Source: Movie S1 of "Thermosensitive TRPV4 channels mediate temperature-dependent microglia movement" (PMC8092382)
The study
The authors culture microglia, the resident macrophages of the central nervous system, from the brains of newborn mice, film them at controlled temperatures, and test whether thermosensitive TRP ion channels play a part in their behaviour.

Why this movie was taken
It is part of the first, basic description of wild-type cells, before any channel is knocked out or blocked. Primary wild-type microglia in a glass-bottom dish, in a temperature-controlled stage incubator, are filmed while the temperature is changed in sequence among 33, 37 and 40 °C. Single panel, phase contrast with a 20x objective, greyscale, no fluorescent marker; focused images were selected from Z-stacks. The paper describes the typical cell at 37 °C as having a fan-shaped cell body and a tail. The current temperature is printed at upper right and the elapsed time (hh:mm:ss) at lower right, from 00:00:00 to 12:57:00 over 260 frames, about 3 min per frame. Scale bar 50 µm.

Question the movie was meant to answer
Does the movement of individual microglia change when the temperature is changed, and if so how, how soon, and does any change persist?

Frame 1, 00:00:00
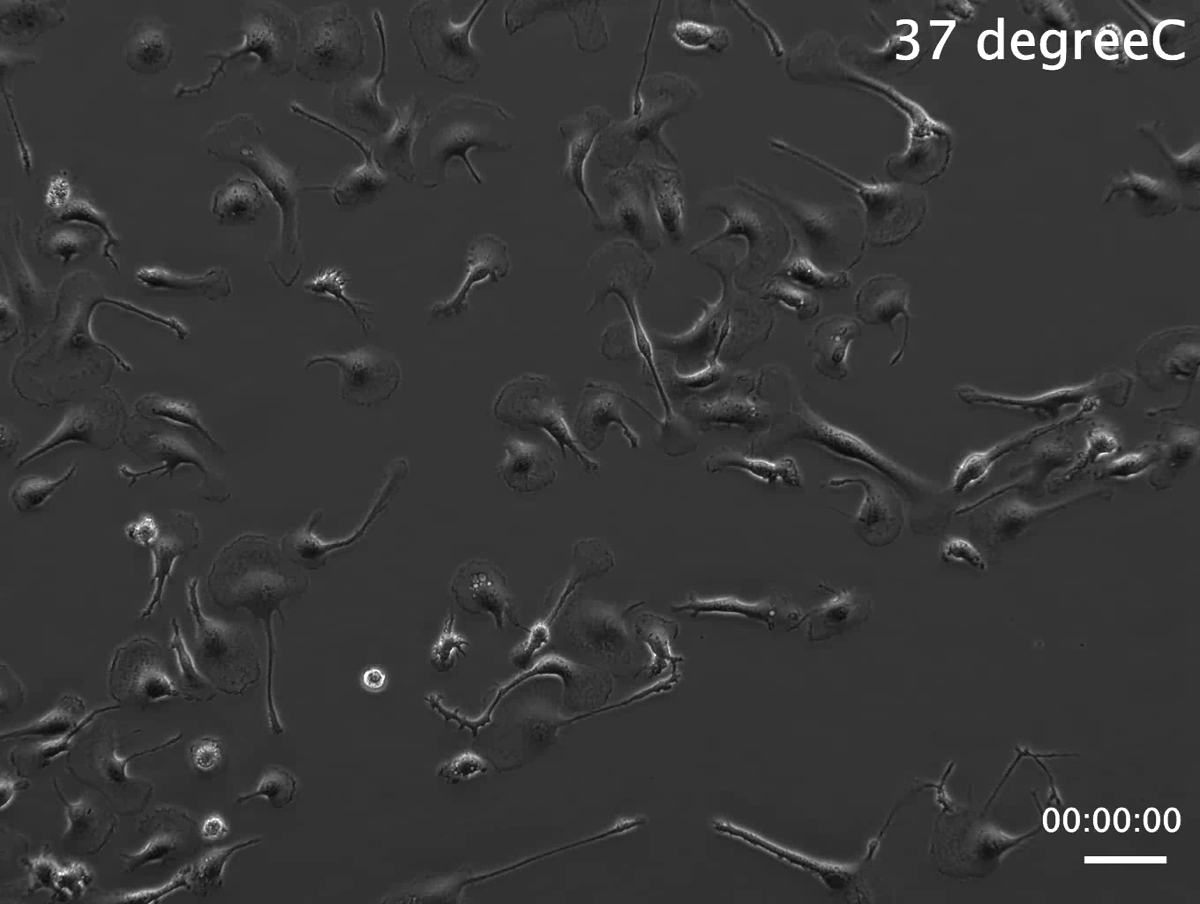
These are microglia, the brain's resident macrophages, taken from newborn mice and crawling on glass without neurons or a tissue gradient to direct them. At 37 °C most are polarised. A thin, fan-shaped lamella with a finely ruffled rim spreads from the thick, nucleus-containing body, and a narrow tail trails behind, in one cell about as long as the 50 µm scale bar. In migrating cells generally, Arp2/3-driven actin polymerisation pushes such a fan forward, new adhesions grip the substrate, and myosin II contraction pulls in the rear; a long tail probably means that rear adhesions release more slowly than the front advances. Because the fans point in all directions, the cells appear to share no common cue.

The population is mixed: some cells are spindle-shaped or branched, some fans overlap, and a few cells are round and phase-bright, so poorly spread, perhaps loosely attached, dividing or dying.

The experiment asks whether warming or cooling changes each cell's movement. Temperature could act directly on polymerisation, motor and metabolic rates, or through thermosensitive TRP channels, whose cation entry, including calcium, can regulate adhesion and contraction. This single frame shows polarity, consistent with migration, but speed and direction have yet to be seen.

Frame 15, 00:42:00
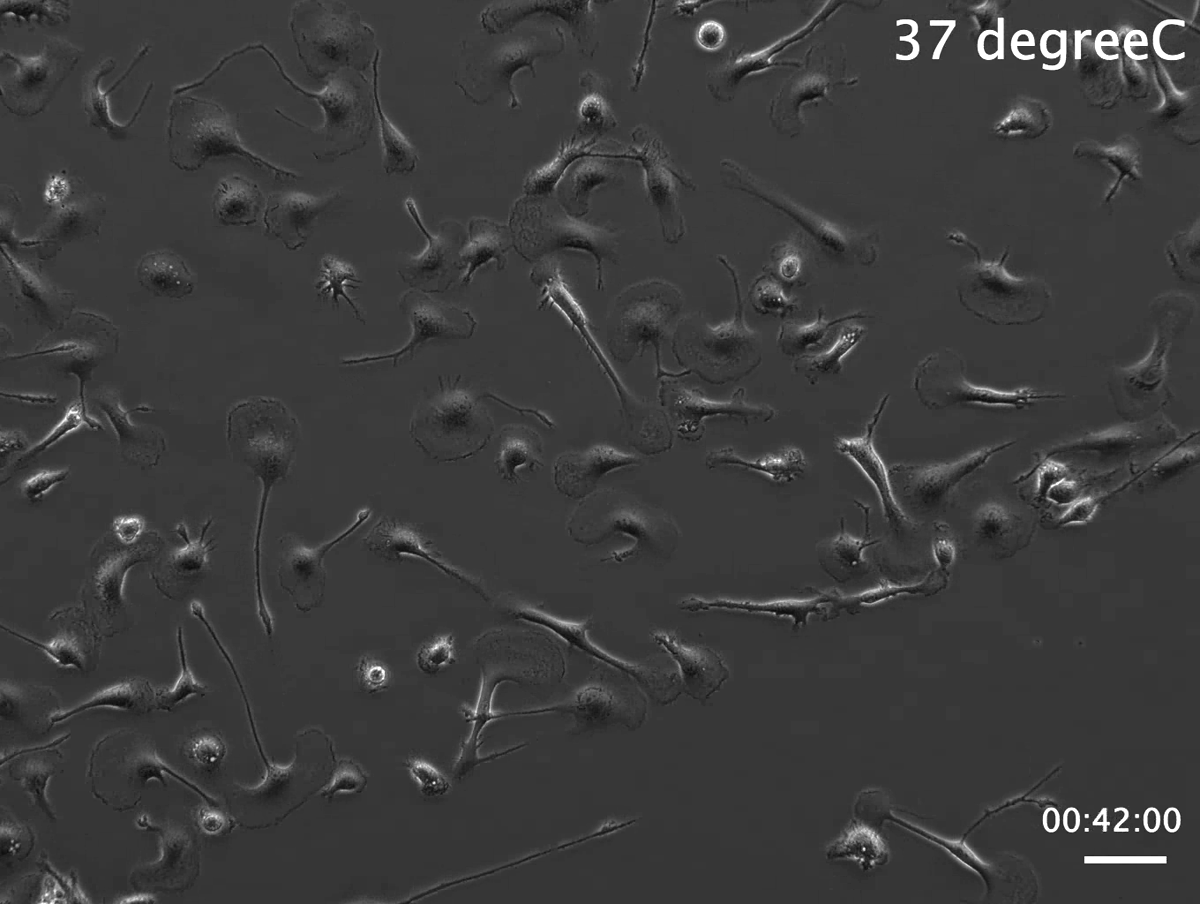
At a steady 37 °C the polarised microglia do migrate, fan first, which confirms the front-rear reading of the first frame and supplies the baseline for the temperature steps. One isolated cell travels roughly 85 µm in 42 min, about 2 µm/min net, but it swings its fan to a new heading partway while its tail shortens, so it is motile without being strictly directed.

Polarity is also replaceable. The spindle-shaped cell beside the crowded group loses the lamella at one end, then spreads a fan at the other and turns its old front into a tail. A nearby cell, stretched between two opposing lamellae, withdraws one of them and shortens. Probably protrusions compete for actin and Rac-type signalling, and contractility pulls in the loser.

Other cells, including several round ones and one flat, evenly spread cell, barely move. Such variation at constant temperature means any heat effect must be judged within individual cells.

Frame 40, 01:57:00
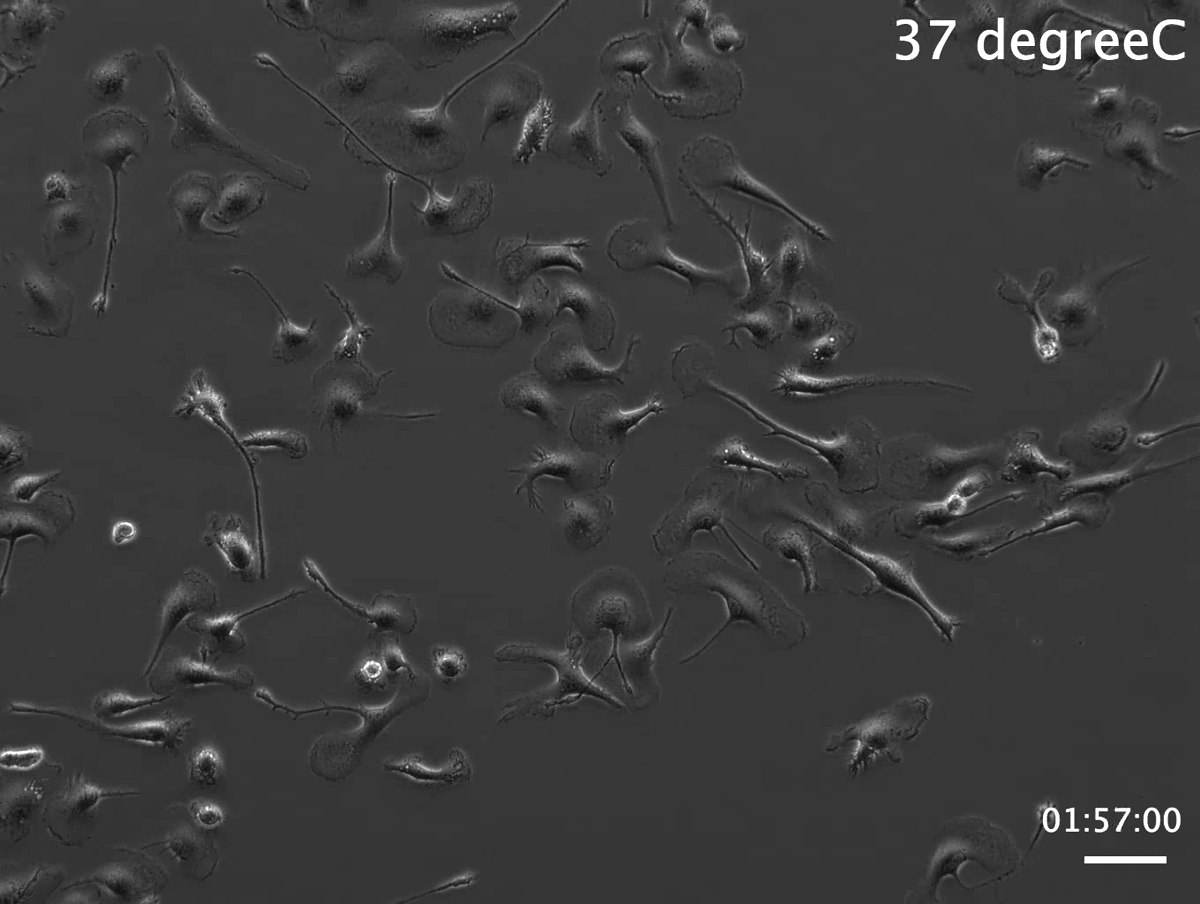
At constant 37 °C the microglia keep migrating, remodelling their polarity and proliferating, so the baseline itself is restless. One cell explains how a tail forms: between about 00:54 and 01:33 its fan advances some 65 µm while the tail tip hardly moves, drawing the rear into a long thread. This supports the earlier idea that rear adhesions release late. The fan then runs among neighbouring cells and is gone by 01:57, leaving a narrow body and the tail. Contact may have suppressed protrusion, but a long-tailed cell in more open space also lost its fan, so spontaneous collapse is possible, perhaps through locally raised contractility.

Some round, phase-bright cells are indeed dividing. One near the upper edge becomes a pair by 00:54; another, in the crowded band, is round at 01:33 and paired by 01:45. Another round cell stays single throughout, so roundness alone does not identify mitosis.

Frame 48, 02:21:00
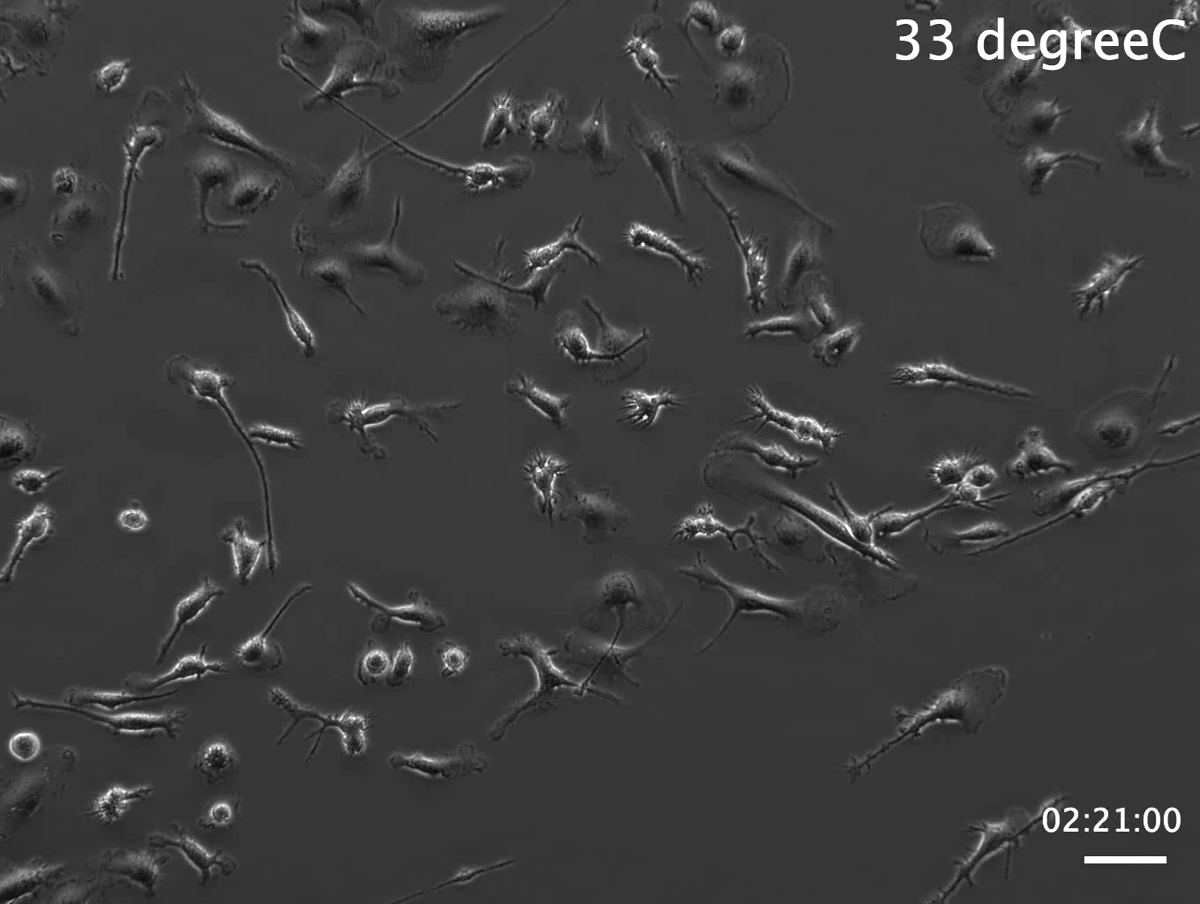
Cooling to 33 °C slows the microglia at once and tips many of them from spreading into retraction, in a wave too widespread to be the occasional fan collapse seen at 37 °C. Averaged over all cells in view, including those that stay put, displacement drops from about 1.3 to 0.8–0.9 µm/min from the first interval after the label changes. Most fans persist at 02:00, but many withdraw between 02:06 and 02:18, leaving narrow, phase-bright, spiky bodies. One long cell loses the lamellae at both ends by 02:09, then shortens from roughly 130 to 60 µm. The spikes are probably retraction fibres held by remaining adhesions, perhaps with some filopodia.

Probably protrusion weakens more than myosin contraction, so cells pull in even as net movement falls; altered TRP-channel cation entry could shift that balance, but this movie cannot test it. The whole field shifts slightly at the step, so disturbance could contribute to the retraction.

The response is uneven: some cells stay spread, and an isolated one advances its fan about 30 µm by 02:21, near 1.4 µm/min, while its tail tip stays anchored. Whether the slowing and the collapse persist is still open.

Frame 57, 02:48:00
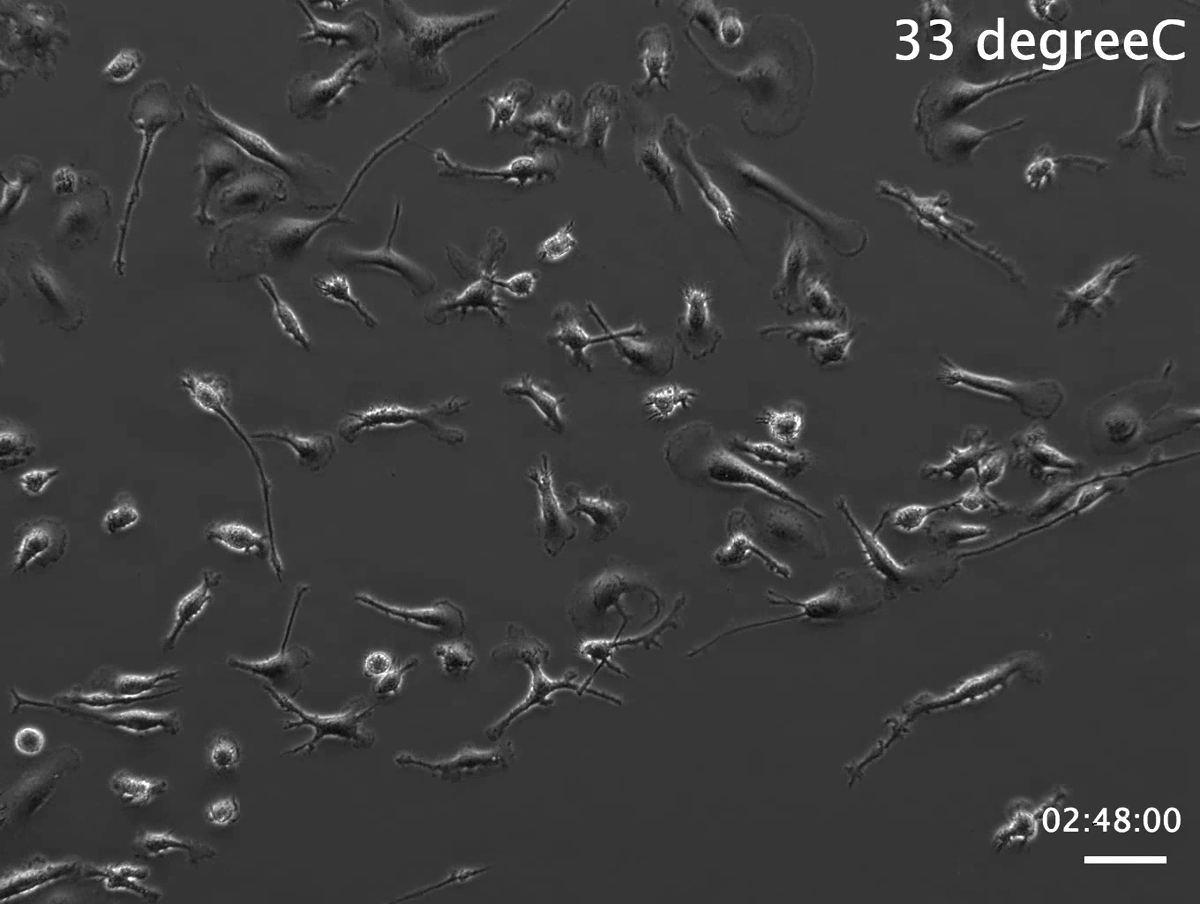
At 33 °C the population is still contracting and slow, but the collapse is already reversible in some microglia, which rebuild a lamella and crawl again within about half an hour, so polymerisation and adhesion still work in the cold. Thick, phase-bright bodies go on becoming more common until about 02:36–02:45, and average displacement stays near 0.8 µm/min, about a third below the 37 °C level. Against that trend, one spiky, elongated cell sprouts a fan sideways from one end by 02:36, draws the rest of its body in behind it, and ends roughly 45 µm away, pointing about perpendicular to its old axis. The narrow cell near the crowded band also spreads a broad front by 02:48.

Rears are releasing too. A long tail above the centre has shortened sharply by 02:36, and a fan-bearing cell advances while its tail tip follows about 50 µm, suggesting that contractility remains effective.

Some cells stay spiky, one rounds up further, and the isolated cell that seemed spared loses its fan around 02:39. Its earlier survival was therefore a delay, or this is ordinary fan turnover. Probably individual cells are resetting the protrusion–contraction balance at different rates while cold keeps the whole population slow; recovery from disturbance would fit the re-spreading, but less easily the continued slowness.

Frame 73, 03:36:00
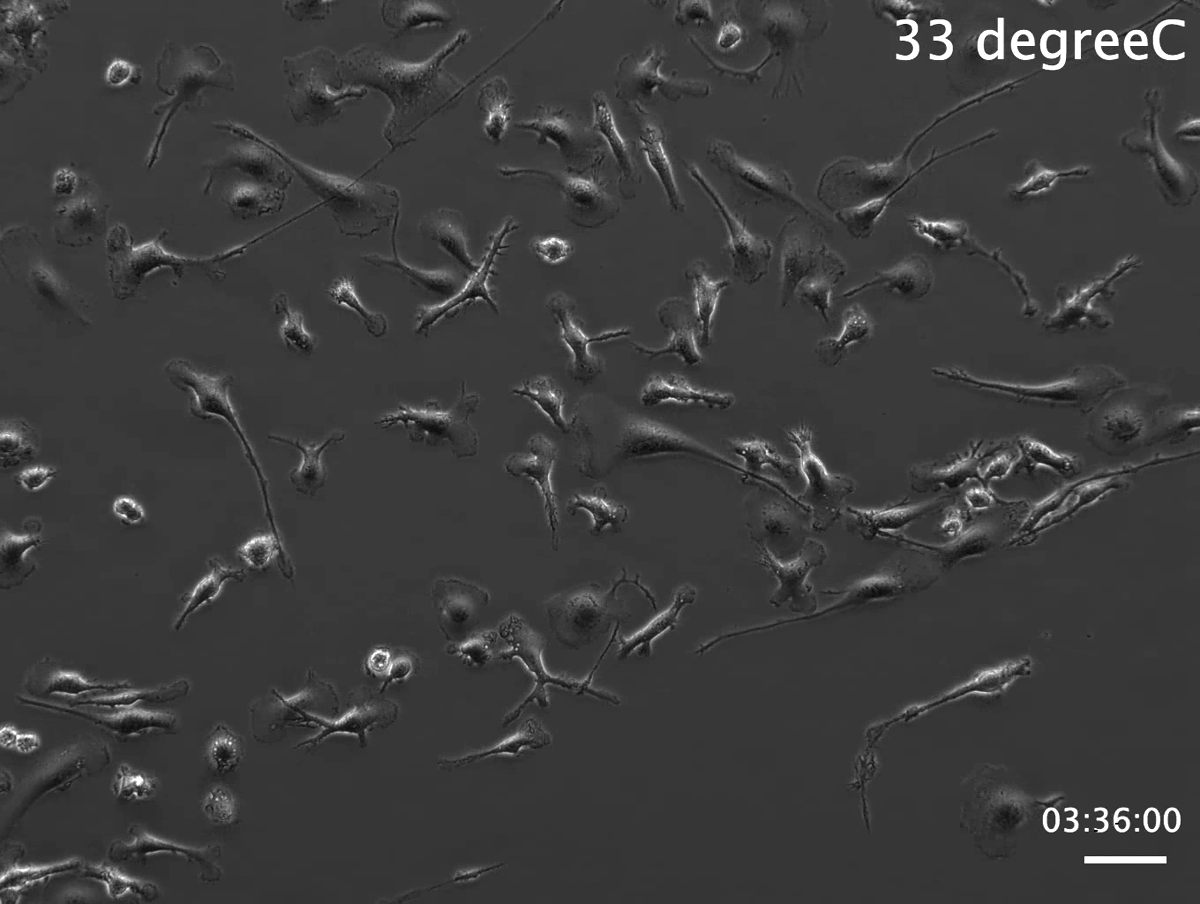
At 33 °C some microglia continue to rebuild lamellae and migrate, so the early collapse did not lock every cell in a retracted state, but the population stays slow. The large central cell advances its fan about 55 µm in 48 min while its tail tip barely moves, stretching the rear further. A cell on the left moves about as far, roughly 1.1–1.3 µm/min, before losing its smooth fan. These are among the more motile cells: averaged over the whole field, displacement is about 0.75 µm/min, roughly 40% below the first 37 °C period, so the slowing is general and has lasted more than an hour and a half.

Re-spreading is often a contest. A rounded, spiky cell right of centre sprouts lamellae in three directions by 03:21, then withdraws two into spiky remnants by 03:36, keeping the third. Local Rac activity and contractility probably decide the winner. A spiky cell at the lower right instead spreads broadly.

Recovery remains incomplete: the long cell at lower right is still fanless, and thick, phase-bright bodies are less common than at the peak but still well above their 37 °C frequency. Another round cell becomes a pair by 03:21, so division also proceeds at 33 °C.

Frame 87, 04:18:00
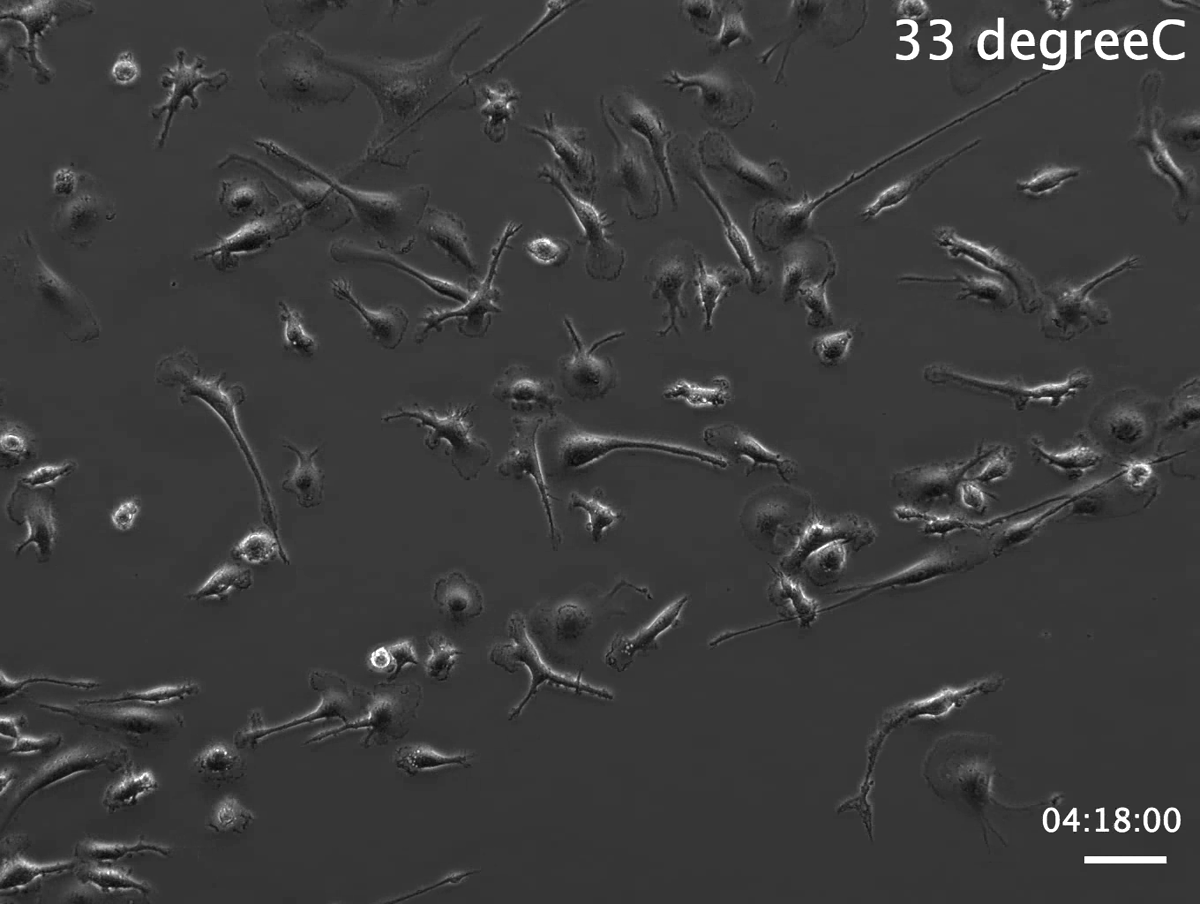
At 33 °C the microglia are still pulling hard, and where each body goes depends on which end lets go. In the large central cell the long-anchored rear finally yields: its tail tip comes forward by roughly 50 µm, fastest between about 03:42 and 03:51, while the front gains much less. The left cell that had lost its fan does the opposite, drawn about 60 µm back toward its tail, mostly by 03:57. Probably myosin tension shortens both cells, and the weaker adhesions, rear or front, give way; active polarity reversal could also explain the second.

Of two neighbours at upper right with parallel tails, one advances its fan about 45 µm and stretches its thread to nearly 190 µm. The other loses its front and slips rearward.

Recovery continues unevenly: the broadly spread lower-right cell now leads with a fan and trails a tail, while the long cell beside it remains fanless two hours after cooling.

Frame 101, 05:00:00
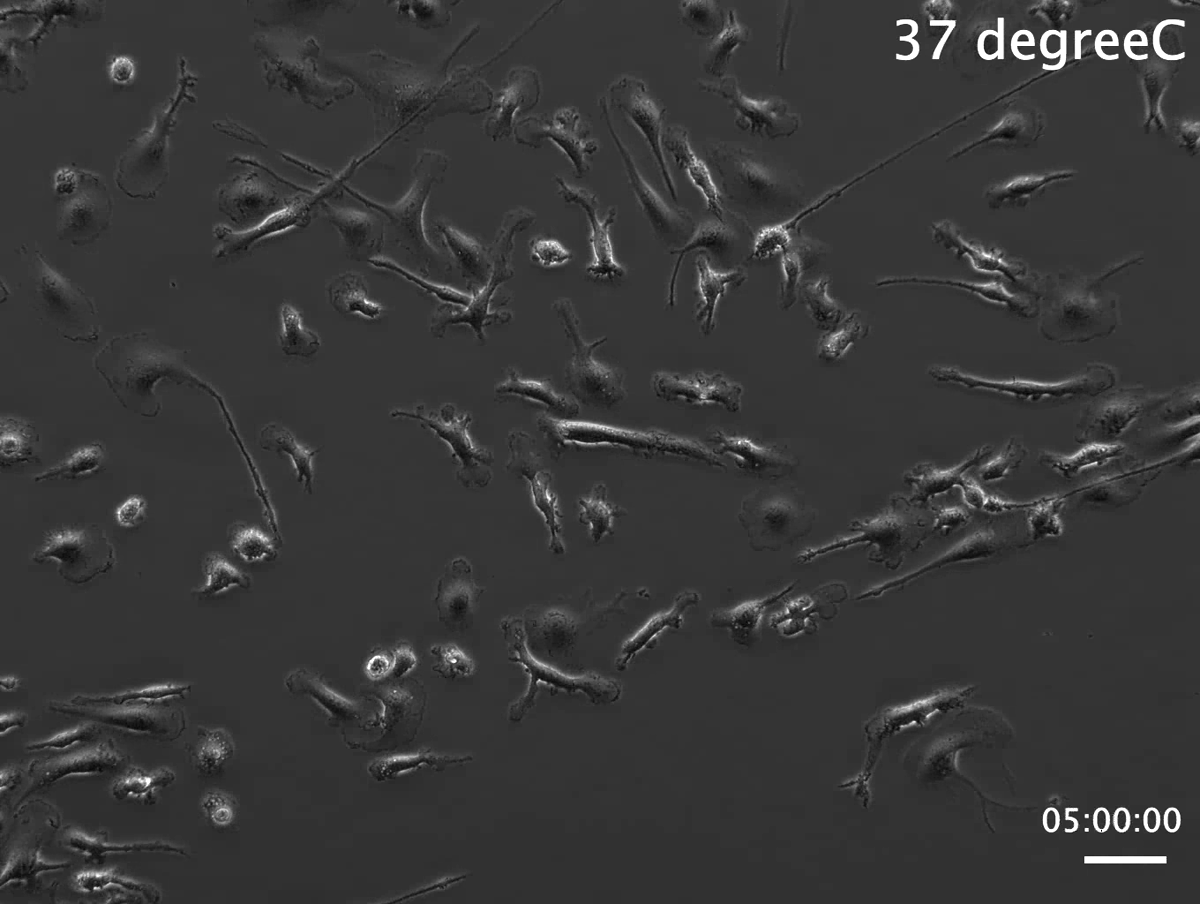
Through the last hour at 33 °C individual microglia restore polarity, yet the population is still retracted and at its slowest when warming starts. Average displacement is about 0.7 µm/min, little more than half the 37 °C value and slightly below the start of the cold period, so three hours have brought no adaptation of movement. Among the recovering cells, a branched, spiky cell at the upper left spreads one fan, draws its other end into a tail, and travels about 50 µm. The spiky cell at the upper right spreads a broad, smooth lamella by 04:33. The left cell pulled back earlier rebuilds its fan at the same end by 04:39, with its tail tip still anchored. That makes passive slippage more likely there than the polarity reversal I offered.

True reversal does occur in the tailed cell that had slipped rearward: it forms a fan on its former tail side and moves about 70 µm. Probably Rac activity and contractility swapped ends.

Meanwhile, the large central cell loses its fan. The label turns to 37 °C only after 04:54, so these changes are not rewarming effects. No population-wide response is visible yet, and the cooling collapse itself took 6–18 minutes.

